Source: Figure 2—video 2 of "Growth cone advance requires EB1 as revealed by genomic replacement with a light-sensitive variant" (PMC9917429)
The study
The authors edit the EB1 gene of human induced pluripotent stem cells so that EB1, a protein that binds growing microtubule plus ends, is replaced by π-EB1, whose two halves come apart in blue light. They turn the cells into cortical neurons (i3Neurons) and ask what EB1 does in developing neurites.

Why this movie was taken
To follow microtubules in growth cones, the tips of growing neurites, before and during blue light on the entire growth cone. Left panel: control i3Neuron. Right panel: π-EB1 EB3-/- i3Neuron, which also lacks the related protein EB3. Microtubules are labelled with SPY555-tubulin, a fluorescent taxane-based dye used at very low concentration; it labels growing ends more dimly than the rest. Contrast is inverted, so microtubules are dark. Live spinning disk confocal imaging. A printed clock runs from 0 to 430 s, and a label reads Dark or Light. Scale bar 5 µm.

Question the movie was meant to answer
How do growth cone microtubules behave before and during blue light, and does this differ between the control and the π-EB1 EB3-/- neuron?

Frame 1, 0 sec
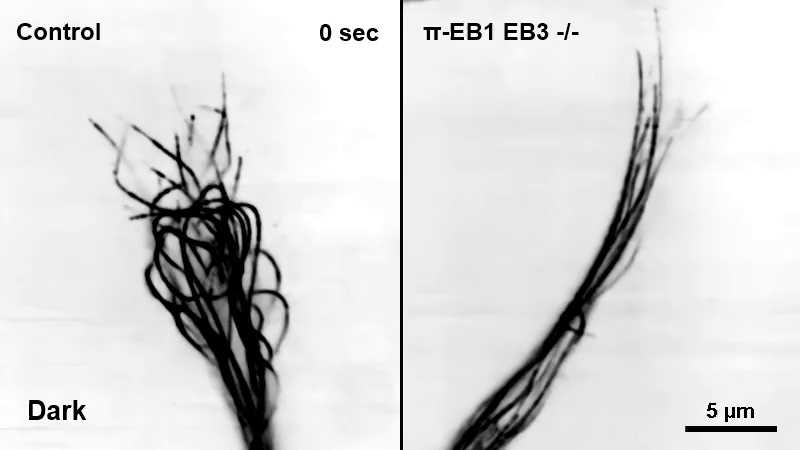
The growth cone steers a neurite partly through its microtubules, which run up the shaft as a bundle, mostly plus end outward in axons, and send single polymers into the actin-rich periphery. There, retrograde actin flow tends to push microtubules back and bend them, so persistent plus-end growth is needed to keep invading. EB1 binds the growing end and recruits partners that regulate growth and link microtubules to actin and the cortex. Blue light will split π-EB1, separating its microtubule-binding half from its partner-recruiting half; without EB3, little can substitute. The control carries no such switch, so it tests for effects of light itself.

Both cells are still in the dark, when π-EB1 should be intact. In the control, the shaft bundle opens into looped, buckled microtubules in the central domain, probably bent by polymerization and actin flow against resistance, while single microtubules fan into the periphery. The π-EB1 neuron holds a straighter, tighter bundle that splays only near its front, with several ends reaching forward. Some distal segments are faint in both, consistent with recent growth that has taken up less dye, though one frame cannot show growth. These shapes differ before any light, so each cell is best compared with its own dark period.

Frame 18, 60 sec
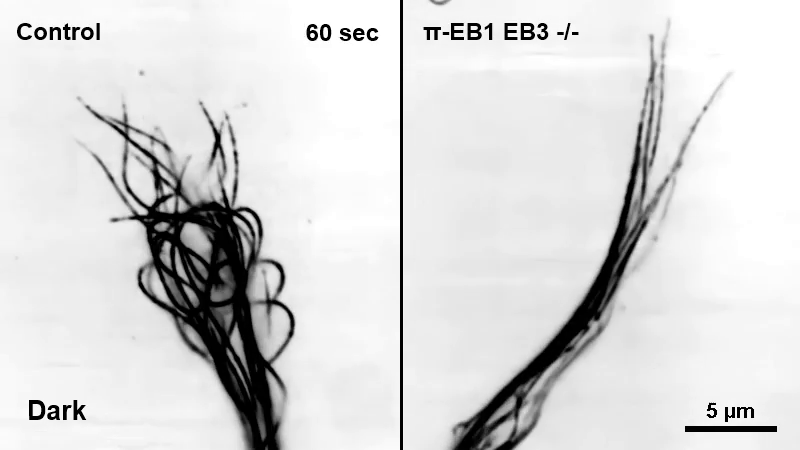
With π-EB1 still intact in the dark, both growth cones keep a lasting microtubule array while the ends in front of it turn over. In the control, the peripheral microtubules change within tens of seconds: some seen at the start are gone, the fan looks short at about 20 s, and then several long polymers extend forward along its flank. This fits dynamic instability, alternating growth and shortening, with actin flow probably bending and sweeping the polymers as well. The central loops and the transverse bundle at their front mostly persist, so they are probably the more stable population.

The π-EB1 neuron also supports growth without EB3. A distal branch that began short and faint lengthens by nearly 3 µm between 30 and 50 s, retreats about 1 µm by 60 s, and stains more strongly, consistent with dye binding the newer polymer or with added microtubules. One strongly stained leading end loses about 2 µm in the first 10 s, yet three ends reach well forward again by 60 s, so shortening and regrowth already alternate here. A small hook in the shaft disappears. Intact π-EB1 is thus compatible with active microtubule invasion before light.

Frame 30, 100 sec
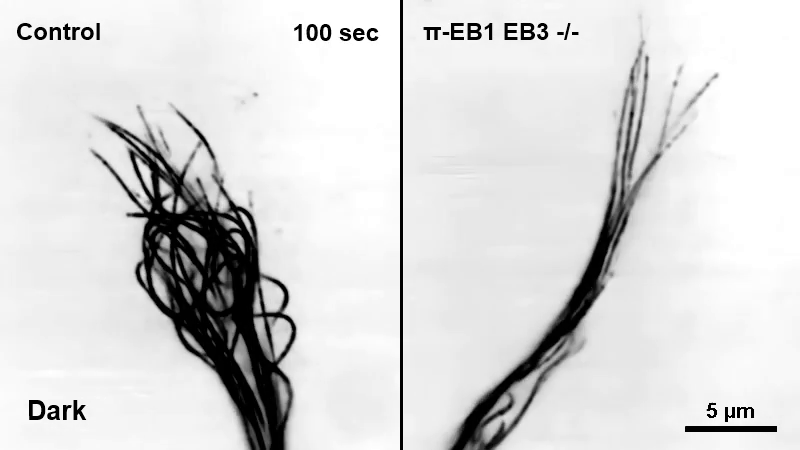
Both growth cones keep exploring with dynamic microtubules in the dark, now rearranging their fans without losing the main arrays. In the control, the forward fan narrows: a polymer on one flank swings inward by 1 to 2 µm while a neighbour no longer reaches as far, and faint new ends appear among the darker ones. Lateral movement of an existing polymer points to sweeping, probably by actin flow, on top of growth and shortening. The side loops persist, supporting their greater stability.

In the π-EB1 neuron, the single distal branch becomes a spray of about three faint, speckled ends, with extra ends clear by 80 s. Their weak dye fits recent polymerization along an existing microtubule track, though splaying of bundled polymers could contribute. The leading group keeps most of its reach. Along the shaft, a bowed strand folds back against the bundle by 100 s and a curl forms near the base, so even the tight bundle is being slid or buckled. This is the pre-light baseline.

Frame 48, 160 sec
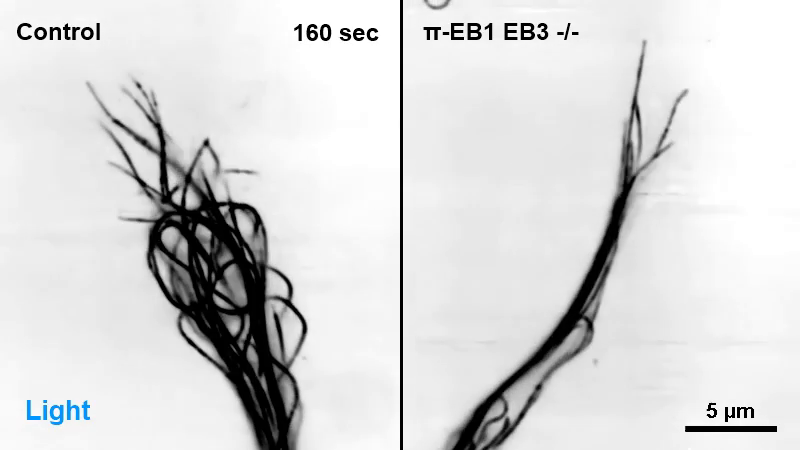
The π-EB1 growth cone begins losing microtubules from its periphery soon after light comes on, between 120 and 130 s. About four leading ends and the side spray persist into the dark's last frame. By 140 s fewer lead, although the longest then reaches farthest. By 160 s that polymer has lost about 2 µm and stands essentially alone ahead of a short forked pair. One spray end loses nearly 3 µm between 130 and 140 s, several times faster than the 3 to 4 µm/min actin flow in the paper's companion actin movie, so it probably depolymerized. Separated from its partner-recruiting half, the EB1 end-binding half probably no longer sustains growth or anchoring, so shortening outpaces regrowth. The side branch kinks at 150 s and loses about 2 µm, which suggests that flow also bends poorly supported polymers. The shaft bundle survives; its side bow formed before light.

The control keeps turning over under the same light: one flank polymer is lost by 160 s, but other tips reach 1 to 2 µm farther forward than at 100 s, and a transverse end shortens, then reappears faint, as expected for regrowth. General phototoxicity or bleaching therefore explains the π-EB1 loss poorly.

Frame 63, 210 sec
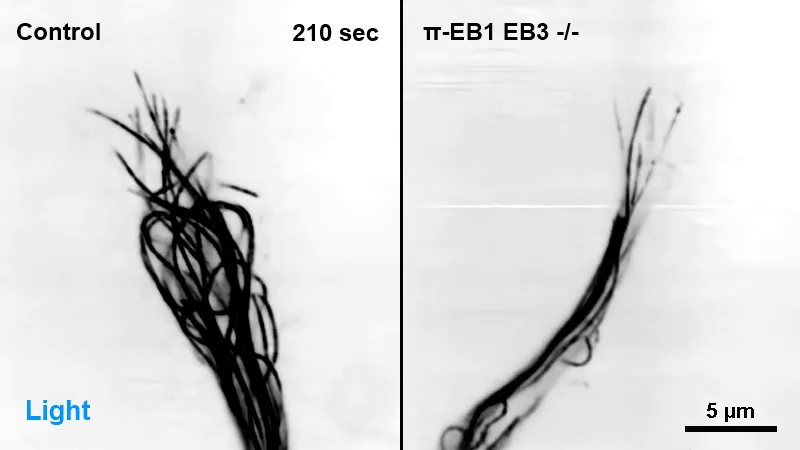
The π-EB1 growth cone keeps losing forward microtubules in light, yet its ends can still polymerize. Its side branch fragments and is mostly gone by 190 s, when isolated specks already mark that flank; they become a faint, speckled end by 200 s, and another faint end is clear on the opposite side by 210 s. Weak staining fits fresh growth, so separated EB1 halves probably compromise persistence or anchoring more than elongation itself. The longest polymer fluctuates until 190 s, then drops back about 2 µm, and the dense bundle front recedes by a similar amount from 160 s. The shaft bow folds in and a hook forms nearby, so sliding or buckling may add to depolymerization.

The control exchanges individual tips but keeps its forward reach under the same light. The side loop on one flank of its shaft collapses against the bundle by 180 s and those opposite flatten, so the earlier notes' stable loops are mechanically mobile, even if their polymers probably survive.

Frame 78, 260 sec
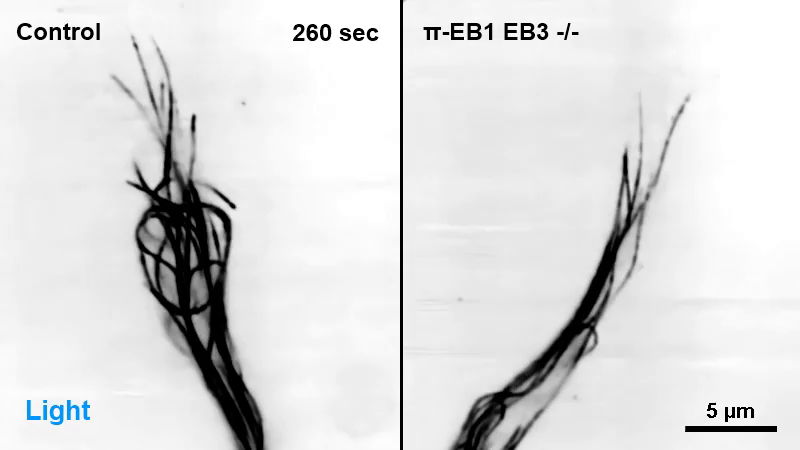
The π-EB1 growth cone settles into a sparse periphery in which some microtubules still grow and last while others shorten. The formerly leading, strongly stained polymer loses about 3.5 µm, mostly from 220 s onward, and the dense front recedes by up to about 1 µm. The flank's broken, speckled ends become one continuous polymer by about 230 s, which then holds its reach for 30 s. Beside it, a fainter end gains about 2 µm between 240 and 260 s, roughly 6 µm/min, so growth in light can be sustained for tens of seconds. Split EB1 therefore does not prevent every end from persisting, which tempers my earlier suggestion. Probably fewer microtubules invade, with more variable success. The shaft hook tightens into a small loop while strands near the base loosen, so sliding or buckling continues.

The control extends its periphery under the same light: faint leading polymers gain about 2 µm and a new end rises beside them, consistent with net growth, since the front of the central loops stays roughly in place. Its shaft-side loops fold in, and the last of them disappear between 250 and 260 s as the shaft narrows; bundling is likely, though some polymer may be lost or leave the focal plane.

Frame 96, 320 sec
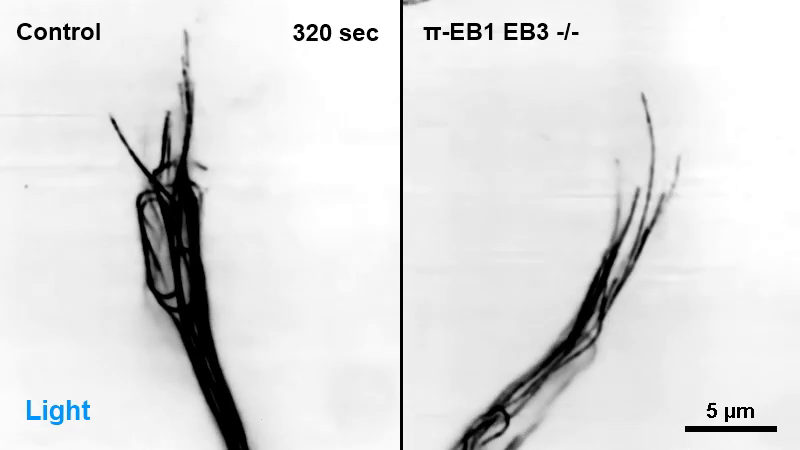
The control growth cone now consolidates, packing its central microtubules together while the periphery turns over. The central loops narrow steadily from about 5 to 3.5 µm between 260 and 300 s, as the side away from the surviving loop folds into the bundle. The surviving loop keeps a length of about 6 µm while it slims, so bundling or lateral compression fits better than stretching along the axis. The leading fan shortens by about 2 µm by 290 s, then a faint, speckled end recovers that reach by about 310 s, as expected for rapid regrowth, while a darker flank polymer extends.

The π-EB1 growth cone still makes long ends in light. As the outer flank end breaks up around 290 s, a faint polymer appears just inward, slightly passes the earlier reach by 300 s and stains more strongly; growth, inward sweeping or both could explain this. Meanwhile the faint end that had grown beside the flank loses about 5 µm by 320 s, and the strongly stained stub next to it loses over 2 µm by 290 s. The dense front behind them recedes by less than 1 µm, so shortening of individual ends outweighs backward movement of the whole bundle. By 320 s fainter ends flank the long polymer. The “sparse periphery” I described was therefore not a fixed state, and at this moment tip number alone separates the cells poorly.

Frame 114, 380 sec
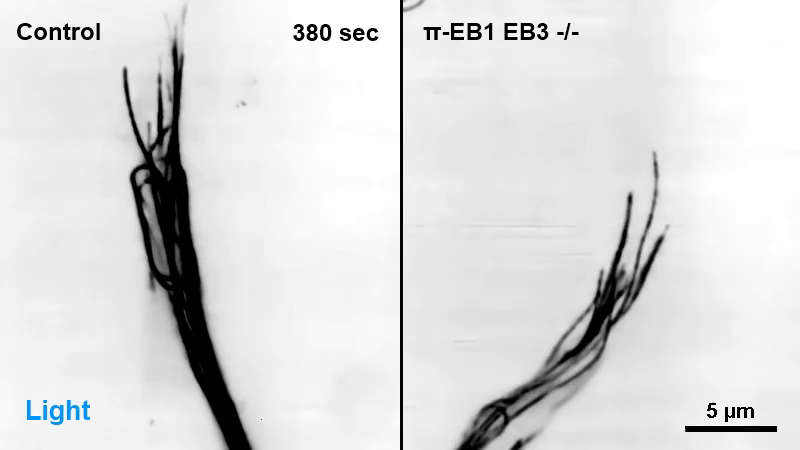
The two growth cones now move in opposite directions under the same light. In the control, the central array itself advances: the surviving loop shifts forward by about 1 µm with little change in length, so forward sliding or pulling probably adds to polymerization. The long flank polymer reaches about 2.5 µm farther, more than that shift explains, which suggests it also grew. Curved transverse ends reach out sideways until about 340 s and are gone by 360 s, leaving a more forward-aligned fan.

In the π-EB1 neuron, the longest end loses about 2 µm by 340 s, then roughly another micrometre before steadying near 360 s, while the outer end falls back by nearly 4 µm. An inner faint end gains over 1 µm by 350 s but loses it within 10 s, supporting growth that starts but rarely persists. The dense front also recedes and strands behind it bow apart, so depolymerization is probably joined by backward sliding or compression. The recovery at 320 s was thus transient, and reach now separates the cells better than tip number.

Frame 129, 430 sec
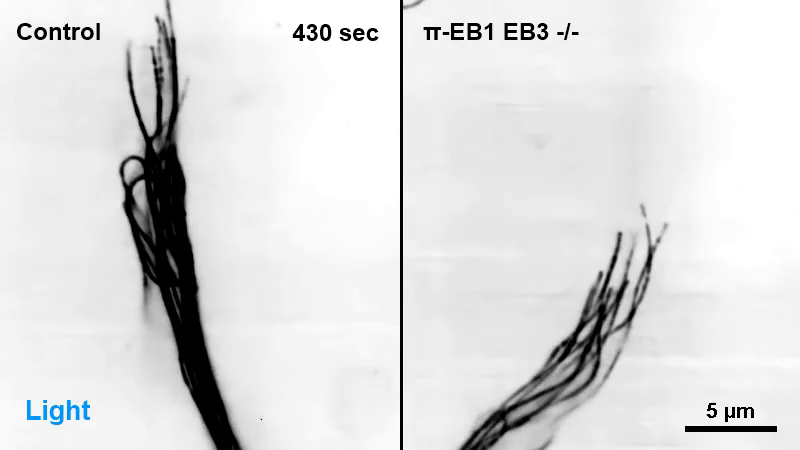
The π-EB1 growth cone loses more of its periphery and cannot refill it. Its longest end holds until about 390 s, then shortens and fades, losing over 4 µm by 430 s. The strongly stained neighbour drops steadily by about 2 µm until 410 s, at roughly 4 µm/min, and then holds. That pace is close to the actin flow in the paper's companion movie, so backward transport is possible for this one. Faint, speckled ends on the outer flank reach past the shrinking polymer by 420 s, so split EB1 still permits growth, but too little lasts to restore reach. Behind them the bundle loosens into separate strands and the basal curl is lost, which suggests backward sliding or release of lateral constraint, in addition to depolymerization.

The control still invades under the same light. Its flank and middle polymers gain about 1 to 2.5 µm, and a faint side end appears, while the foremost tips leave the field. The front of its loop rounds into a small ring as the rest presses against the bundle. A faint tail extends about 3 µm rearward from the loop by 400 s and is partly lost by 430 s, probably a looped microtubule growing back toward the shaft and then shortening. Misdirected growth thus coexists with net advance.

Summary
Growth cone microtubules extend from the neurite shaft into the actin-rich periphery, where dynamic ends grow and shorten against actin flow that probably pushes them back. EB1 at growing ends recruits partners that help them persist. In the dark (0–120 s), both neurons turn over peripheral microtubules in front of a lasting array, so intact π-EB1 supports invasion without EB3. Light begins between 120 and 130 s. By 160 s the π-EB1 neuron has lost most leading ends. Faint new ends still appear (200–260 s), and a long one forms near 300 s, but none restores the original reach. From 320 to 430 s the longest ends shorten, the dense front recedes and the bundle loosens; reach falls by more than 10 µm compared with 100 s. Under the same light, the control renews its fan, packs its central loops together (260–300 s), and advances until its foremost tips leave the field by 430 s.

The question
The movie answers clearly for these two cells and partly for the genotypes. Before light (0, 100 s), both growth cones hold dynamic microtubules that reach the periphery. During light, the π-EB1 EB3-/- neuron loses forward microtubules within about 40 s (160 s), recovers only transiently (320 s), and retracts (430 s). The control keeps growing forward (210, 320, 430 s), so light alone explains the loss poorly. Growth continues without intact EB1, but ends less often last. One cell per genotype, different starting shapes and no dark recovery limit generality. The paper's longer companion movie shows the same divergence in another pair, though there the π-EB1 neurite retracts over many minutes. Some losses are too fast for actin flow and so are probably depolymerization; slower ones could also be backward sliding.

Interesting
1. The π-EB1 bundle loosens into bowed strands as its front recedes (380–430 s). Split EB1 may weaken anchoring, letting actomyosin or motors push the array backward: actin flow persists in light at 3–4 µm/min in the companion actin movie. Weaker guidance into bundles is an alternative, since fly axons lacking Eb1 form disorganised curls [PMC8284659]. Moderate confidence. Photobleached or photoactivated marks on the bundle would separate sliding from depolymerization; inhibiting myosin II would test the force.

2. Faint, speckled ends keep appearing in light yet mostly fail, so intact EB1 may matter more for persistence than for starting growth. Moderate confidence, because splaying can mimic growth. In HeLa cells, EB1 but not ch-TOG attaches ends to the cortex [PMC3520847]. Tracking ends with a CKAP5 (ch-TOG) fusion would measure growth rate and catastrophe frequency, if its own localization survives light: it binds ends without EB1 in HeLa cells [PMC3520847], but the fly counterpart depends partly on Eb1 in axons [PMC8284659]. Returning to dark would test rescue.

3. The control folds its loops into a tight, advancing bundle, and one loop sends out a faint rearward tail (400 s) that is partly lost by 430 s. This could be consolidation before neurite advance, with a misdirected plus end that does not last. Low to moderate confidence, since it could be spontaneous or light-related. Controls kept dark, with actin co-imaged and plus-end tracking of the tail, would help.

